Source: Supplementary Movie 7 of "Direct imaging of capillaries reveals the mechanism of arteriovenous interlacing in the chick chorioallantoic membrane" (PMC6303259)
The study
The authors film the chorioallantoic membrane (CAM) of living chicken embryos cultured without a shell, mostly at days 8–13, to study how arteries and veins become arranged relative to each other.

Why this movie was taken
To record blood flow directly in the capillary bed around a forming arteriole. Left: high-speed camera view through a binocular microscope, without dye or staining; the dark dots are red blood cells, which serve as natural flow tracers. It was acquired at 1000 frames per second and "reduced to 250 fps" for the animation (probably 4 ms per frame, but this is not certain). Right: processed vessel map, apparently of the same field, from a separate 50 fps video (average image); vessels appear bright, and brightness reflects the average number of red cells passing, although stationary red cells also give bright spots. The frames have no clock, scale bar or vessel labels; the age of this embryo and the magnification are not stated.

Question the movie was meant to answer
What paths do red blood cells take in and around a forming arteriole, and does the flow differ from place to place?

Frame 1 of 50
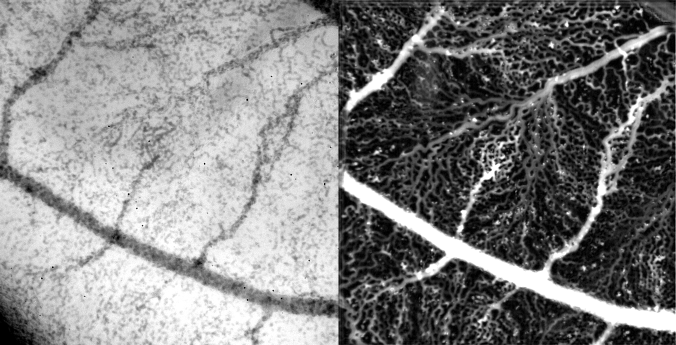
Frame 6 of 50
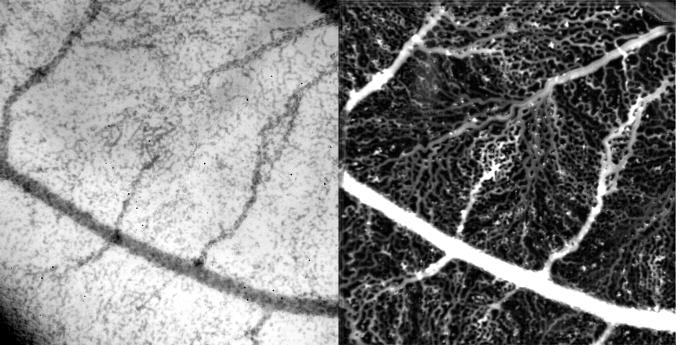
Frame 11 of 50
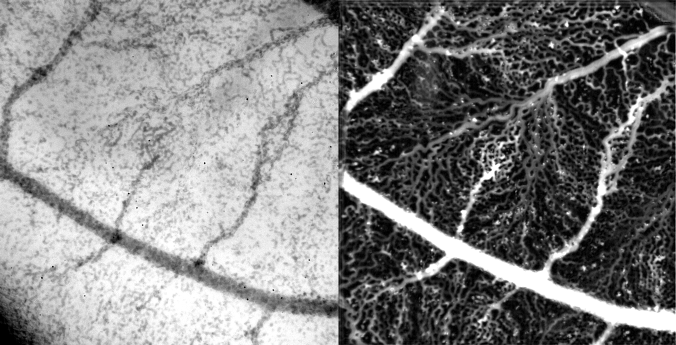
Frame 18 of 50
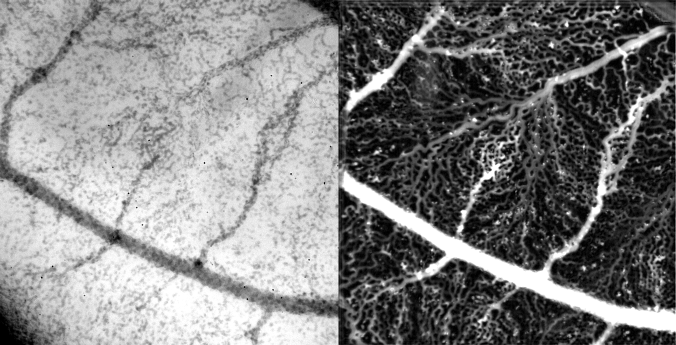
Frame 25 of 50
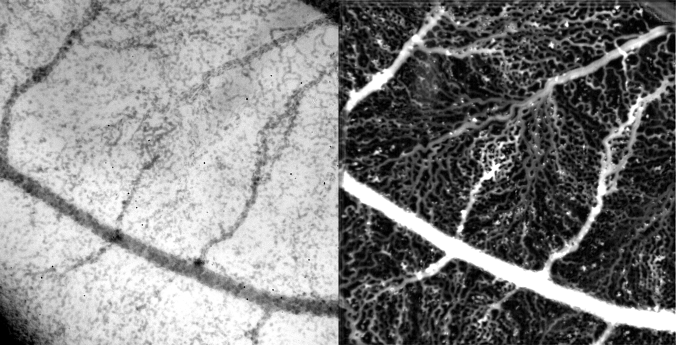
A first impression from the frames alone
The apex of a forming arteriole is packed with cells that do not move, while moving channels pass it on both sides. Seen: the tip and the central dark network keep their shape and texture throughout, while cells in the stem below keep moving and leave by side capillaries. Inference: the venous inlets lie beside the stem, so the apex may sit at a nearly even pressure. Cells could drift in and pack there with little force to move them on. A plug, a temporary stop or very slow creep would look the same. In other vascular beds flow helps decide which vessels persist, so a cell-rich but apparently unperfused apex raises the question of how this arteriole could lengthen.

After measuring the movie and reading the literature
Red cells stand still at an arteriole's tip
In a film of about a fifth of a second of one chick embryo membrane, the capillaries at the tip of one small growing artery are crowded with red blood cells that do not move while blood streams past; the paper already shows that flow avoids this area, and cells at three tips in another film do move.

At one arteriole apex, in one clip of one embryo, red cells are crowded and do not move. What causes this, and how long it lasts, could not be tested: the clip covers about 0.2 s by inference and only falling arterial speed (1.05 to 0.37 px/frame), and there is no dye, pressure measurement or longer film of this apex. The one repeat test went against a general rule: in Movie 3, 0 of 3 arteriole tips were still, although their tufts are rich in cells.

The observation itself is sound. Frame 1 and frame 50 correlate at 0.96 in the club and tuft and at 0.60-0.88 in eight other boxes. Common shift there is at most 0.15 pixel. Meanwhile cells climb the stem, leave by a side branch and stream round the tuft; kymographs show slanted streaks in those vessels and straight lines in the tip. The field is steady and no left-panel frame repeats.

Still dark cells fill 84% of the mapped lumen in the tuft and 13-31% in six other boxes; the tuft ranks first of 1,856 overlapping windows. The dark objects coincide with lumens drawn from a separate video, so they are most likely red cells in vessels. Stillness alone is not special: other patches as large lack motion. Crowding together with stillness is.

The likeliest reading is a stop in a poorly drained tip plexus, because the stem loses its blood sideways. This is inference. A pause, slow creep, a plug or injury would look the same. The separate average image shows the tuft unusually bright, which fits lasting crowding, but agreement at cell level is no better than elsewhere (Spearman 0.31 vs 0.21-0.56). In Movie 3 one measure did find more always-dark pixels at the tips, but filled trunks confound it. The first reader's even-pressure idea is untested; moving venous channels also arch just above the tuft, which makes it less likely.

The source paper already states that flow swerves around the apex, plots a zone of exclusion for this very field in Fig. 5, says flow is absent in flat tips, and models the zone. It does not, in the parts read, mention stopped, packed cells; for another field it describes the zone as optically less dense. What is left as new is small: at this apex the excluded zone is full of blood that does not move. Filming the same tip over many beats, with plasma dye, would decide.

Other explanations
1) Pause within the beat or slow creep, about 30%: only falling flow is recorded, and the tip cells in Movie 3 do move. The tuft is bright in the separate 50 fps average (168 vs 76-130 at still-occupied lumen in six other boxes), which fits lasting crowding, but fast-changing crowding would also do; cell-level agreement in the tuft is Spearman 0.31, within the 0.21-0.56 elsewhere, so persistence of the same cells is not shown. 2) Plug or injury from shell-less culture or handling, about 12%: looks the same; one embryo; not excluded. 3) Even pressure because venous inlets lie beside the stem (first reader), about 5%: untested; geometry speaks against it, as moving venous channels also arch just above the tuft. 4) Dirt, pigment, camera specks or tissue texture, about 3%: sharp specks were masked, and the mesh matches mapped lumens.

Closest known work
PMC6303259 (source, opened) is the nearest: same field, same lack of flow round the tip. Left as new: only that the excluded zone of this one apex is crowded with still red cells, with numbers. PMC8669669 (opened at keyword passages): intravital CAM imaging in which preferential flow paths emerge from a capillary mesh; no packed still apex in those passages. PMC8440514 (listing only): flow mapping in developing chicken vessels. PMC12340613 (listing only): transient capillary stalls in mouse cortex. Seven searches gave no direct match in listings; open-access titles and abstracts only.

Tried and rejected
Lag-correlation map alone: not distinctive (tuft 93rd, club 82nd percentile). Largest motion-free disc: not unique. Looking for lumen empty in the clip but filled in the map, as proof of later movement: only 2% of tuft lumen was empty. Same-cell matching between recordings: inconclusive. Movie 7 still-threshold on Movie 3: unsuitable for counting, as noise is higher; relative SD over 5 frames was 0.078-0.093 at tips and 0.060-0.071 in plexus. Longest dark run in Movie 3 pointed the other way (7-20% of pixels at tips dark in all 97 frames vs 1-2% in plexus), but the tip boxes include filled arteriole trunks, so it is confounded; some lasting occupancy at those tips is not excluded. Integer-step speed estimates were replaced by gradient estimates.

